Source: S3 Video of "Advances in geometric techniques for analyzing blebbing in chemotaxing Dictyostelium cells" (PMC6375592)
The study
The authors film starved Dictyostelium discoideum cells crawling under a slab of agarose towards a source of cAMP, and develop image-analysis tools that turn the cell outline into a mathematical curve, so that area and edge curvature can be measured. Their interest is in blebs, blister-like protrusions in which the membrane detaches from the actin cortex.

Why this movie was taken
It is one of the example cells used to illustrate the outline fitting and curvature measurements. A wild-type (Ax2) cell expresses LifeAct-GFP, which labels F-actin, including the cortex (shown in grey, brighter where there is more signal). The gel is 0.7% agarose without RITC-dextran, so the membrane is not shown separately. Single panel, spinning disc confocal, one frame every 0.8 s, clock from 0.00 to 29.60 s. Scale bar 10 µm. The direction of the cAMP source is not marked in the frames.

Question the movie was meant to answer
How do the cell's outline and its F-actin change from frame to frame, and what is the shape of the edge at any place where it changes?

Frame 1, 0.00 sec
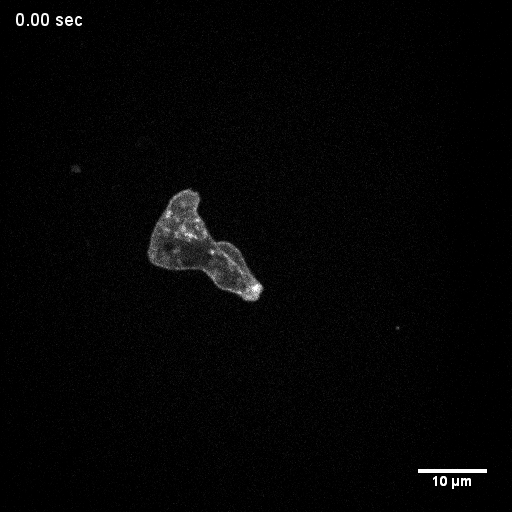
This starved Dictyostelium cell is squeezed beneath agarose, where it can advance in two ways: by polymerising actin against the membrane to push out a pseudopod, or by blebbing. In a bleb, myosin II-driven cortical tension pressurises the cytoplasm until membrane tears from the cortex and balloons out, typically within about a second. The abandoned cortex lingers as an F-actin "scar" and disassembles while a new cortex assembles under the displaced membrane. Known work links blebbing to stiff confinement and to concave stretches of edge, where membrane tension pulls outward, so outline curvature is the thing to measure. LifeAct reports only F-actin, so freshly bared membrane may be nearly invisible.

The cell is already polarised, with a wide body joined by a waist to a narrower lobe whose tip holds the densest F-actin. That tip could be an actin-driven front or a contracted rear; one frame cannot say. On one flank of the narrow lobe, a rounded bulge lies outside a bright F-actin line running from the waist toward the tip. This is probably a recent bleb over its scar, and its rim already carries F-actin, so re-cortication is under way. Elsewhere a thin cortex appears continuous, and F-actin puncta cluster in the wide body.

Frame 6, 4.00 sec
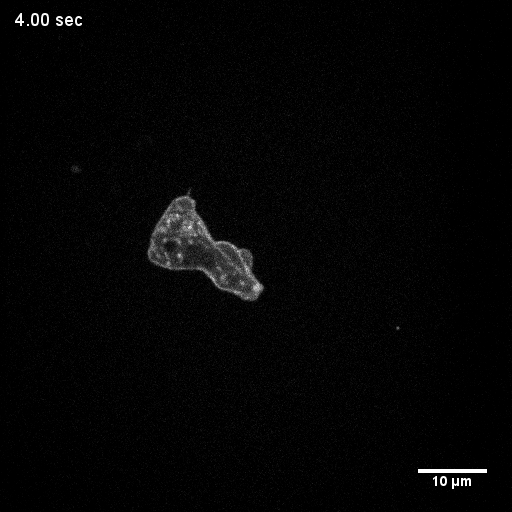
The cell fires a second bleb from the flank of the first, between that bleb's crest and the F-actin-rich tip. Membrane there is still in place at 1.60 s. By 2.40 s a faint, rounded pocket lies outside it, reaching nearly full size within one 0.8 s interval, too abruptly for typical actin-driven extension and as expected for pressure-driven detachment. The first bleb's rim stays behind as the new scar, so that rim was indeed a rebuilt cortex. LifeAct then strengthens along the new edge by 3.20–4.00 s as it re-corticates. The parent edge was nearly straight, perhaps slightly concave. The bleb is strongly convex, about 3 µm wide, and leaves a sharp concave notch on the crest side, a plausible site for another bleb.

The opposite end draws in by roughly 1 µm, leaving a thin thread, probably a retraction fibre. That favours it as the rear and the blebbing lobe as the front, although the lobe's tip barely advances and its F-actin dims.

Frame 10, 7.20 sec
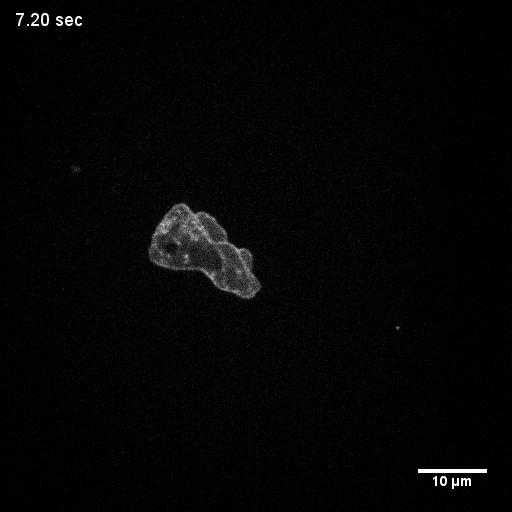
The cell fires a third, larger bleb, this time from the wide body, on the same flank as the first two. A faint haze appears at 4.80 s beside the concave corner where the body meets the first bleb. By 5.60 s a smooth pocket about 5–6 µm long and 2 µm deep extends along the body toward the opposite end. That fits membrane peeling away from a concave start, probably helped by the tension there. The pocket first lacks a bright rim, then LifeAct outlines it by 6.40 s as a new cortex assembles; the old cortex remains as an increasingly patchy scar. The bleb's convex edge leaves sharp notches at both ends.

The first bleb's scar has largely disassembled, while the second's persists. F-actin at the lobe's tip also disperses without advance, and the far end draws in another 1 µm, its thread no longer visible.

My reading of the lobe as the front now looks too simple: the blebbing flank may be the active side, perhaps facing cAMP.

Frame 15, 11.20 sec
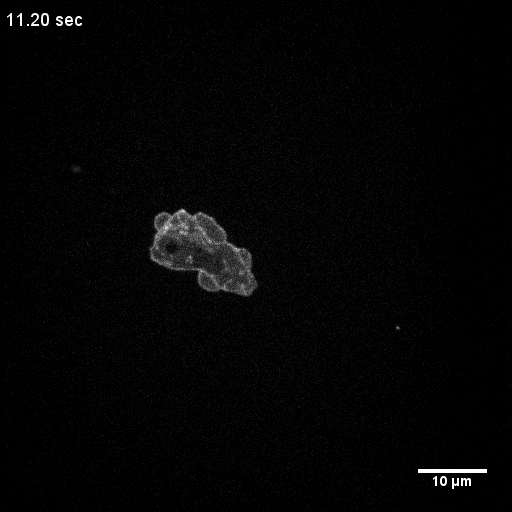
The cell fires two blebs almost together, at well-separated sites. At 8.80 s neither is clearly formed; by 9.60 s a faint pocket bulges from the concave waist on the previously quiet flank, and another from the wide body, across the far end from the third bleb. Their near-synchrony suggests a shared rise in cytoplasmic pressure, with local edge conditions choosing where membrane tears free. The far end draws in nearly 1 µm and the lobe's tip slightly, consistent with contraction, though myosin is not visible.

The waist bleb supports a concave start; the other's parent edge looked nearly straight, so curvature alone may not decide the site. Both become convex caps 2.5–3 µm wide with notched ends. LifeAct outlines them by 10.40 s and strengthens by 11.20 s as cortex reassembles. Older scars in the lobe fade, while the third's remains patchy.

Blebbing on opposite flanks weakens my reading of a single active, cAMP-facing side.

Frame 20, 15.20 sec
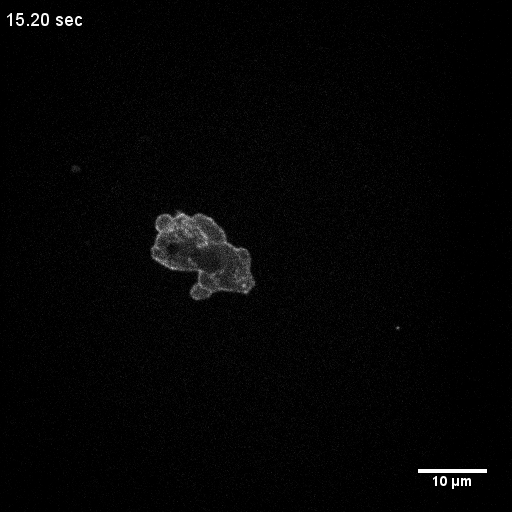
The cell stacks a bleb on a bleb: the waist bleb, only about 3 s old, gives way at its crest. A faint haze lies outside it at 12.80 s, and by 13.60 s a pocket about 3 µm wide and 2 µm deep bulges out, still without a sharp rim. LifeAct outlines it by 14.40 s as new cortex assembles, while the older bleb's rim stays behind as a scar. Because this parent edge was convex, concavity cannot be required for detachment. The freshly rebuilt cortex was probably still weakly linked to the membrane, as the second bleb's origin on the first also suggests.

The second bleb's scar has largely disassembled, merging that bleb with the lobe. The third's persists as a ragged F-actin band, though it has opened toward the waist. The lobe's tip draws in slightly and its edge beside the waist bleb smooths, consistent with contraction sustaining pressure. A faint tuft at the far end could be a retraction fibre or a starting bleb.

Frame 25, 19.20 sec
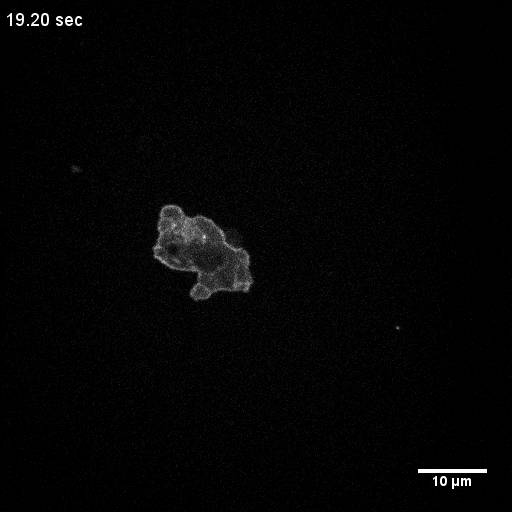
The cell fires a bleb at the end I had been calling the rear. By 16.00 s a faint pocket fills the concave notch beside the round body bleb and overlaps that bleb's crest. By 16.80 s LifeAct outlines a convex cap about 3.5 µm wide, pushing that end out by about 1 µm. The speed and late rim fit pressure-driven detachment beside a concave corner. The tuft seen at 15.20 s lies at the cap's shoulder, so it may have been the bleb's first sign or a separate wisp of F-actin; the frames do not decide. A retracting rear is now a weaker reading of this end.

The third bleb's scar breaks into puncta and has largely disassembled by 19.20 s, while the scar under the stacked waist bleb persists.

At 19.20 s a rimless haze appears outside the concave corner between the third bleb and the lobe, with the F-actin edge still intact behind it. This is probably another bleb caught at detachment, before its cortex assembles.

Inside the lobe, a thin F-actin line shifts position from 18.40 to 19.20 s; whether it is a surface fold, a scar or moving cortical actin is unclear.

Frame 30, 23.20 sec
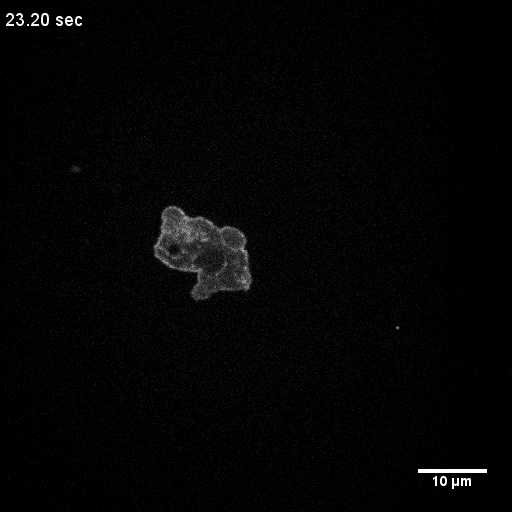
The cell completes the bleb caught starting at 19.20 s, confirming that haze as membrane detaching from a still-intact cortex. By 20.00 s it fills a rounded pocket about 4 µm wide and 2.5 µm deep, so expansion essentially ends within one or two frames. LifeAct then outlines the rim by 20.80 s and strengthens to 23.20 s as cortex reassembles, probably halting growth. The bleb turns a concave corner into a strongly convex cap with a sharp notch at each end, while the old cortex persists beneath it as a scar.

No further bleb clearly appears, so the cell spends the rest of the interval remodelling. The scar under the stacked waist bleb disassembles, opening it to the lobe, and third-bleb scar remnants pass from bright patches to diffuse signal. The lobe's flank also smooths.

A thin F-actin arc now borders a LifeAct-poor rounded region near the waist, possibly the nucleus or a large vacuole; the arc's origin is unclear. Despite repeated blebbing, the cell body has barely moved.

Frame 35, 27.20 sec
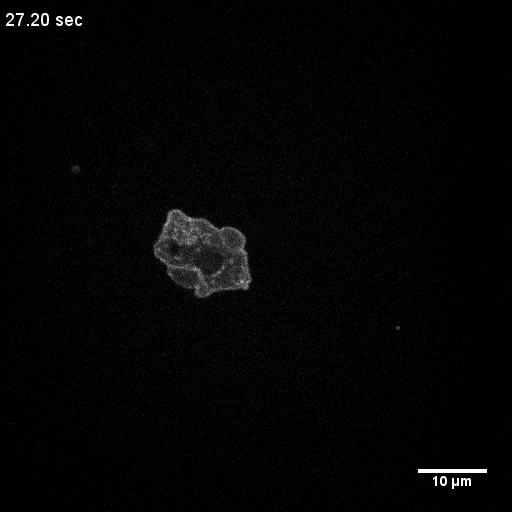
The cell fires a large bleb into its sharpest concave corner, where the wide body meets the stacked waist bleb. The corner is still empty at 24.80 s. At 25.60 s a faint, rimless haze fills its deepest part, so membrane begins to leave there. By 26.40 s a pocket about 5 µm wide and 3 µm deep bridges the corner, and LifeAct outlines its smooth convex rim by 27.20 s as new cortex assembles. The old cortex remains as a bright, bent scar that preserves the previous outline, strong evidence that membrane left while the cortex stayed.

Catching the start at the most concave point supports outward membrane tension favouring detachment there. Yet the corner had been deeply concave for about 10 s, so shape alone does not set the timing; pressure must probably rise, or membrane–cortex links weaken, first.

The waist bleb's tip and the wide body's rounded knob each draw in by roughly half a micron, the knob becoming angular. Contraction could drive this, perhaps helping to displace cytoplasm into the new bleb. The scar under the 19.20 s bleb is fading but remains traceable.

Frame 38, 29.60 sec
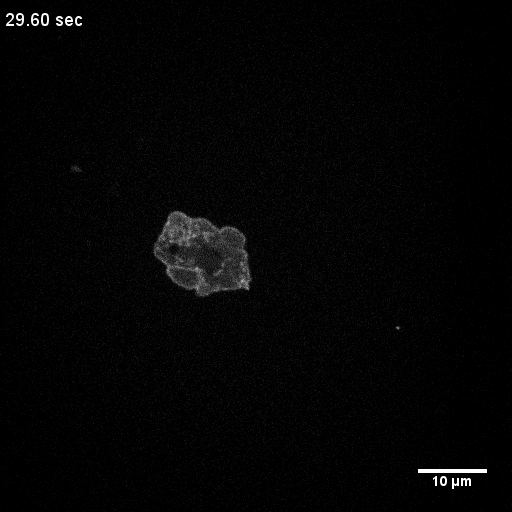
The cell starts no clear new bleb and instead rebuilds cortex in the old ones. The large corner bleb keeps its size and convex outline while LifeAct strengthens along its rim, as expected if newly assembled F-actin is now resisting pressure. Its bent scar is still almost complete about 4 s after the first haze, so this bleb remains partly walled off from the cell body.

The bleb that began at 19.20 s is a stage further on: the last of its scar breaks up, and its interior now opens into the cytoplasm. That puts scar clearance here at roughly 10 s, within the range of the earlier blebs and about ten times slower than expansion. Actin freed from scars could feed new cortex, though LifeAct cannot trace that.

The narrow lobe's tip stays moderately rich in F-actin, essentially unchanged over this interval, and does not advance, so no actin-driven pseudopod is evident. The body's knob keeps drawing in slightly. Over the movie, blebs have repeatedly turned edge, often concave, into convex caps, with only about 1 µm of net displacement and no settled front.

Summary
This starved cell reshapes its edge by blebbing. Membrane detaches from the F-actin cortex and balloons out within one or two 0.8 s frames. LifeAct then marks a new cortex within another frame or two, while the old cortex stays behind as a scar; those followed to the end cleared over about 7–14 s, slower than the few seconds reported for blebs in microchannels (PMC5051935). Cytoplasmic pressure from myosin II contraction is the known driver, though neither was measured here.

One bleb was probably already present at 0.00 s. Eight more appeared, by first visible sign: at 2.40 s on that bleb's flank, at 4.80 s on the wide body, at 9.60 s at two distant sites, at 12.80 s on the crest of the waist bleb, at 16.00 s (perhaps 15.20 s) at the supposed rear, at 19.20 s in a corner beside the third bleb, and at 25.60 s in the deep corner by the waist bleb. The lobe's tip and the body's end meanwhile drew in. The cell became more compact in shape, with about 1 µm of net movement and no settled front.

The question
The movie answers it partly. The outline changes in abrupt, local steps: convex caps about 2.5–6 µm wide with notched ends. F-actin first stays on the old edge, then also lines the new one, as at 7.20, 15.20, 23.20 and 29.60 s. Five of the eight new blebs started on stretches that included clearly concave edge (4.80, 9.60 waist, 16.00, 19.20 and 25.60 s; sharpest curvature about −0.6 to −1.3 per µm). Two arose from nearly straight edge (2.40 and 9.60 s, body) and one from convex edge (12.80 s). Four starts were caught as haze: three in a concave corner, one on a convex crest. Concavity is therefore not required. Nor is a preference proven here: this lobed outline has so many corners that random stretches of similar length often include one, and eight blebs are too few. There is no separate membrane label, and 0.8 s sampling blurs most starts.

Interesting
1. Young blebs bleb again: at 2.40 s from the first bleb's flank and at 12.80 s from a cap about 3 s old; the 16.00 s cap also overlaps a younger bleb's crest. Rebuilt cortex may be weakly anchored to membrane. Confidence is moderate, from two clear cases. Imaging a membrane–cortex linker such as talin alongside LifeAct, and relating bleb age to re-blebbing, would test this.

2. The cell's long axis shortens from roughly 19.5 to 16 µm while it blebs on several sides, including two blebs at once at 9.60 s, yet its footprint stays constant within about 5%. Area lost at the ends is thus roughly matched by bleb area. This could be whole-cell contraction, perhaps like the "cringe" after sudden cAMP exposure. The shortening is clear, but its cause is a guess. Myosin II-GFP imaging, controlled cAMP steps and myosin II-null cells, which cannot bleb (PMC5532237), would help.

3. Scars open unevenly: the third bleb's went patchy, opened toward the waist, then fragmented, while the last remained almost whole after about 4 s. Local disassembly may control when a bleb rejoins the cytoplasm. Confidence is moderate for the pattern and low for the mechanism. Photobleaching scars, perturbing cofilin or Aip1, and tracking organelle entry would test it.

